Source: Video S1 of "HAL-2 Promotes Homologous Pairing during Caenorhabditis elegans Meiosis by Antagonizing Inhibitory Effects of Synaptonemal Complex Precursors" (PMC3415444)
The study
The authors examine the C. elegans germ line to ask what the nuclear protein HAL-2 does when homologous chromosomes find and pair with each other in early meiosis. They compare wild-type worms with hal-2 mutants and with double mutants that also lack synaptonemal complex proteins.

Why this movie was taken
It is the wild-type control for live imaging of the nuclear envelope. It shows germ cell nuclei of the transition zone, the gonad region where nuclei enter meiotic prophase, in a freshly dissected adult kept at 25°C for 20 h from the L4 stage. Pink is ZYG-12::GFP, an outer nuclear envelope protein belonging to a complex that spans the envelope and connects chromosomes to cytoplasmic microtubules. Blue is DNA, stained with Hoechst 33342. There is a single panel. Each frame is a maximum intensity projection of 3 optical sections 1.95 µm apart, taken every 15 s for 5 min and played at 2 frames/s. Scale bar 4 µm.

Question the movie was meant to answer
How is ZYG-12::GFP distributed around wild-type transition zone nuclei, and does that distribution change over 5 min?

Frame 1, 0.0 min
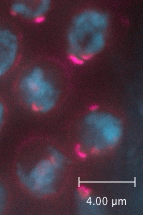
These germ cells are entering meiotic prophase, when each chromosome must find its homologous partner before the synaptonemal complex joins the two along their length. From other work in C. elegans, a pairing centre near one end of each chromosome attaches to the inner nuclear membrane protein SUN-1. SUN-1 binds ZYG-12 across the envelope, and ZYG-12 engages dynein on cytoplasmic microtubules. Force from outside can thus move chromosome ends along the envelope, helping homologues meet and be tested. ZYG-12::GFP therefore reports where this linkage is concentrated, and this wild-type control sets the normal pattern and mobility against which hal-2 mutants can be judged.

The linkage is already gathered into patches. Most nuclei carry one to a few bright ZYG-12 foci or short plaques beside the DNA, while a faint rim of ZYG-12 continues around the rest of the envelope. In several nuclei the chromatin is drawn to one side, leaving a DNA-poor region probably occupied by the nucleolus, as expected of transition zone nuclei. Patches overlying DNA probably lie on the upper or lower envelope, flattened by projection. With fewer patches than the twelve chromosomes, several ends may share one, though thin sampling could miss others. Movement cannot be judged yet.

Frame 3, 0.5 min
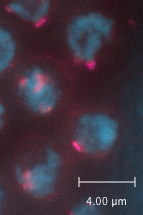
The ZYG-12 patches are mobile and change shape within seconds, so the linkage is concentrated at sites that are not fixed on the envelope. In the nucleus with ring-like chromatin, the two neighbouring plaques give way to one compact patch about 1 µm along the envelope with a faint remnant beside it, and an arm of chromatin now reaches that patch. In the nucleus below it, a bent plaque shortens into a straight bar while its separate patches disappear. They may have joined the bar or slipped between the widely spaced sections.

In the horned nucleus, ZYG-12 shifts to the opposite side of the DNA while the chromatin keeps its outline, which argues against rotation of the whole nucleus. Dynein pulling on ZYG-12 probably drives these movements, dragging attached chromosome ends so that patches meet and part. Neither microtubules nor pairing centres are labelled, and 15 s sampling leaves individual patch identities uncertain.

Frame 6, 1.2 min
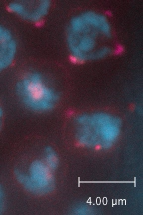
The linkage sites keep merging and separating, and chromatin sometimes goes with them, which strengthens the view that the ZYG-12 patches transmit force to chromosomes. In the ring-like nucleus, a small focus sits on the flank at 0.8 min, then ZYG-12 lies in two patches at the lower edge. Within the last 15 s, a patch appears about 2.4 µm along the envelope with a thin chromatin arm stretched to it. If it came from the lower edge, it moved at roughly 0.16 µm/s, at the fast end of the range reported for wild-type SUN-1 aggregates (PMC2991264) and fast enough to suggest dynein pulling. The flank focus returning into section could explain the patch instead, though not easily the new arm. In the horned nucleus, a focus caps the horn, which narrows and tilts about 0.4 µm toward it without clearly lengthening, then swings back once the focus is gone.

Grouping is reversible across the population. The nucleus with three patches ends with one compact patch over its DNA, while its neighbour's bar gives way to smaller, scattered foci. Some patches may instead have left the sampled sections. The V-shaped nucleus keeps both its patches nearly in place, so mobility differs between nuclei or over time.

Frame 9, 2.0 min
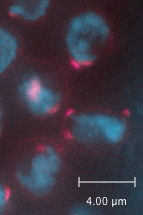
ZYG-12 patches can reverse direction and bring chromatin back with them, so the pulling on chromosomes is not one-way. In the ring-like nucleus, the distant patch first keeps its stretched chromatin arm, then moves about 2 µm back along the envelope within 15 s (roughly 0.14 µm/s if it is the same patch). The arm retracts with it, and by 2.0 min two patches abut beneath the DNA. Chromosome ends may have come together, as a search for partners would require, but whether they are homologues cannot be told.

In the rectangular nucleus, the chromatin lengthens from about 3.2 to 3.8 µm and flattens as patches settle at opposite ends, suggesting opposing pulls. The horned nucleus gains a bright plaque over its horn, then smaller foci; rapid sliding or movement between sections explains this better than new protein. The V-shaped nucleus, earlier the quiet one, loses its lower patch, so its stability was temporary. The pointed fold of chromatin that met this patch rounds off as it dims, which fits release of a local pull, although part of that nucleus lies outside the field.

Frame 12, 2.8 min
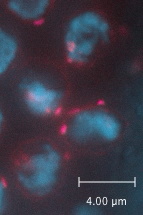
Linkage sites join, slide and split again within tens of seconds, so grouping is only transient here. In the ring-like nucleus, the two abutting patches become one compact patch, with chromatin tapering toward it, within 15 s. That patch then spreads, and by 2.8 min one patch overlies the DNA about 1 µm from a smaller focus at the edge. Chromosome ends may thus be brought together, then separated if the contact is not stabilised, though pairing itself is unlabelled. In other work, most SUN-1 aggregates likewise stayed together for less than a minute (PMC2991264).

In the rectangular nucleus, ZYG-12 from the far end appears to slide about 1.8 µm along the envelope over 45 s. The chromatin shortens only slightly, from about 3.8 to 3.5 µm, mostly in the first 15 s, and then arches without rounding up. Partial recoil as the far pull slackens is possible, but most of the slide brings no further shortening.

The V-shaped nucleus loses both patches by 2.5 min, and a bright one is back at its lower edge at 2.8 min.

Coupling is not always visible: in the horned nucleus, a patch shifts about 1 µm away from the horn in 15 s, then breaks up, while the horn stays put. Perhaps it moves just one chromosome end, too little DNA to resolve.

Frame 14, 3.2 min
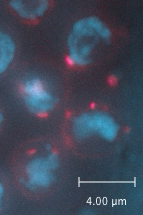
The linkage sites go through another round of gathering and dispersal, so the patches keep remodelling without settling. In the ring-like nucleus, ZYG-12 goes from two patches to one diffuse patch beneath the DNA, then to a bright, compact patch about 1.2 µm along the envelope within 15 s (roughly 0.08 µm/s if it is the same patch). That is still fast enough to suggest dynein pulling.

In its left-hand neighbour, the lower foci give way to one plaque that shifts only about 0.5 µm in 15 s, so patches differ in how far they travel over the same time. The rectangular nucleus does the reverse: its bright patches give way to one corner patch, then to dispersed foci of unequal brightness. Its chromatin bends and tapers toward a focus at one end, consistent with local pulling.

In the horned nucleus, scattered ZYG-12 gathers into a short plaque, and a second patch lies beside the horn, whose tip is now a nearly separate DNA knob. Possibly one chromosome end is being drawn out, though a shift between sections could also look like this.

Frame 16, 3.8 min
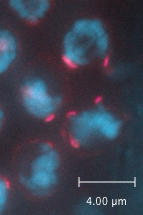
Some linkage sites now hold nearly still while others travel, even on the same envelope, so each site seems to be pulled independently. In the ring-like nucleus, the compact patch spreads into a plaque about 1.4 µm long and shifts by only about 0.3 µm per 15 s. On the opposite side, ZYG-12 caps the chromatin arm, then appears about 2 µm along the envelope 15 s later (roughly 0.14 µm/s if it is the same patch). The arm lengthens after it, nearly closing the ring. This supports force passing from patch to chromosome, probably through dynein.

The rectangular nucleus regathers its dispersed foci into three bright, short patches, and a thin chromatin projection about 0.5 µm tall rises toward one. In the horned nucleus, the DNA knob rejoins the chromatin as a continuous arm beneath a focus, which then dims. The knob was therefore probably the tip of a tethered arm, not a chromosome end separating. The left-hand neighbour again shows a clear chromatin arm, as it did at 2.8 min, with no patch at its tip, so its linkage may be too weak or out of section.

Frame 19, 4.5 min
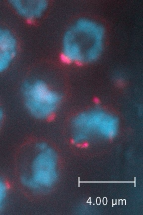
The linkage sites can converge and bring chromatin together, but the gathering remains reversible. In the ring-like nucleus, the patch on the arm approaches the lower plaque, which spreads to meet it; their separation falls from about 2.6 to 1.5 µm and the chromatin ring closes within 15 s. By 4.2 min, one bright, compact patch dominates. By 4.5 min, a smaller focus lies about 1 µm from it. Dynein probably brings ends into one cluster, then draws some out again, while the ring stays nearly closed, although one patch may simply have left the sampled sections.

In the rectangular nucleus, the upper patch and most of its chromatin projection disappear together and return together at almost the same site. This supports coupling, whether the pair moved along the envelope or in and out of the sampled sections. Foci also gather beneath its chromatin.

The left-hand neighbour holds its lower patch for 45 s while faint, diffuse ZYG-12 over its DNA shifts position. The horned nucleus keeps its arms although ZYG-12 fades to a rim, so the arms outlast the visible linkage or their patch is out of section.

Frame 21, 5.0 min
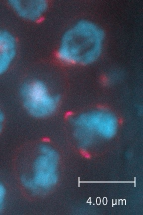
The linkage sites are still regrouping at the end of the five minutes, so wild-type ZYG-12 stays patchy without settling. In the rectangular nucleus, the lower foci join into a bent plaque and a lobe of chromatin extends about 0.4 µm toward it. The plaque then becomes a compact bar about 0.5 µm farther out on the envelope, with the thinning lobe still tapering toward it. About 3 µm away across the same end of the nucleus, a diffuse haze becomes a bright patch with chromatin tapering toward it. The patch probably slid into the sampled sections, since new protein would be unlikely to accumulate in 15 s. Meanwhile the upper patch fades as its chromatin projection flattens, and a focus at the far end shifts by about 1.2 µm. Chromatin is again drawn toward separate sites, consistent with independent dynein pulls.

In the ring-like nucleus, the two patches become one longer plaque with a faint focus beyond it, then the plaque dims and thins to two weak ends. The left-hand neighbour loses its long-held lower patch but keeps its chromatin arm.

In the horned nucleus, ZYG-12 returns over the upper arm and stays there for 15 s, so this arm again lies beneath a visible linkage site.

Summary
In transition zone nuclei, ZYG-12 marks where the envelope-spanning linkage is concentrated. From other work, SUN-1 and ZYG-12 connect chromosome pairing centres to dynein on microtubules, so cytoplasmic force can help homologues meet. From 0.0 min the linkage was already gathered into patches above a faint rim of ZYG-12. The patches slid, merged and split within 15–30 s, with the larger shifts at apparent speeds near 0.08–0.16 µm/s. Wild-type SUN-1 aggregates mostly move at 0.04–0.16 µm/s and also meet, fuse and disperse (PMC2991264).

In the ring-like nucleus, a chromatin arm reached a distant patch at 1.2 min, then retracted as ZYG-12 returned by 2.0 min. Separate patches at 3.8 min converged at 4.0–4.2 min as the ring closed, split by 4.5 min, then joined into one plaque that thinned and dimmed by 5.0 min. In the rectangular nucleus, chromatin lengthened around 2.0 min, shortened slightly by 2.2 min, and sent out a projection at 3.8 min and a lobe at 4.8 min. Chromatin following patches supports force transmission, probably by dynein, although motors, microtubules and homologues are unlabelled.

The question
Wild-type ZYG-12 is concentrated in one to a few bright patches per nucleus, usually beside chromatin, with a weak rim elsewhere on the envelope. The distribution changes continually over 5 min: patches move, regroup and change shape, sometimes pausing, but the patchy state persists. The frames at 0.0, 1.2, 2.8, 3.8 and 5.0 min show this, most clearly in the ring-like and rectangular nuclei. The companion hal-2 recording shows a more even rim without such bright patches.

The movie answers both parts clearly in qualitative terms. It answers only partly for patch number, speed and identity, because three widely spaced sections miss some envelope and 15 s sampling breaks continuity. It cannot by itself show what drives the movement, whether pairing succeeds, or what HAL-2 does.

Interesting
First, chromatin arms extend toward patches and retract with them (ring-like nucleus, 1.2–2.0 min; rectangular nucleus projection, 3.8–4.5 min). Chromatin may act as an elastic tether that recoils when force drops. I am moderately sure. Labelling a pairing centre and imaging every second, with and without dynein depletion, would test this.

Second, patches on one envelope behave independently: around 3.8 min one plaque held nearly still while another patch travelled. Each may engage its own microtubules and pause when motors detach or oppose one another. I am fairly sure of the behaviour, unsure of the cause. Imaging ZYG-12, microtubules and dynein together in full volumes would help.

Third, bright patches can lie off the visible chromatin (rectangular nucleus, 2.8 min). Thin chromatin too faint for Hoechst may bridge the gap, or patches may form without a chromosome attached. I have low confidence in either, since projection confuses depth. Super-resolution imaging of ZYG-12 with pairing-centre proteins, and mutants lacking those proteins, could distinguish them.

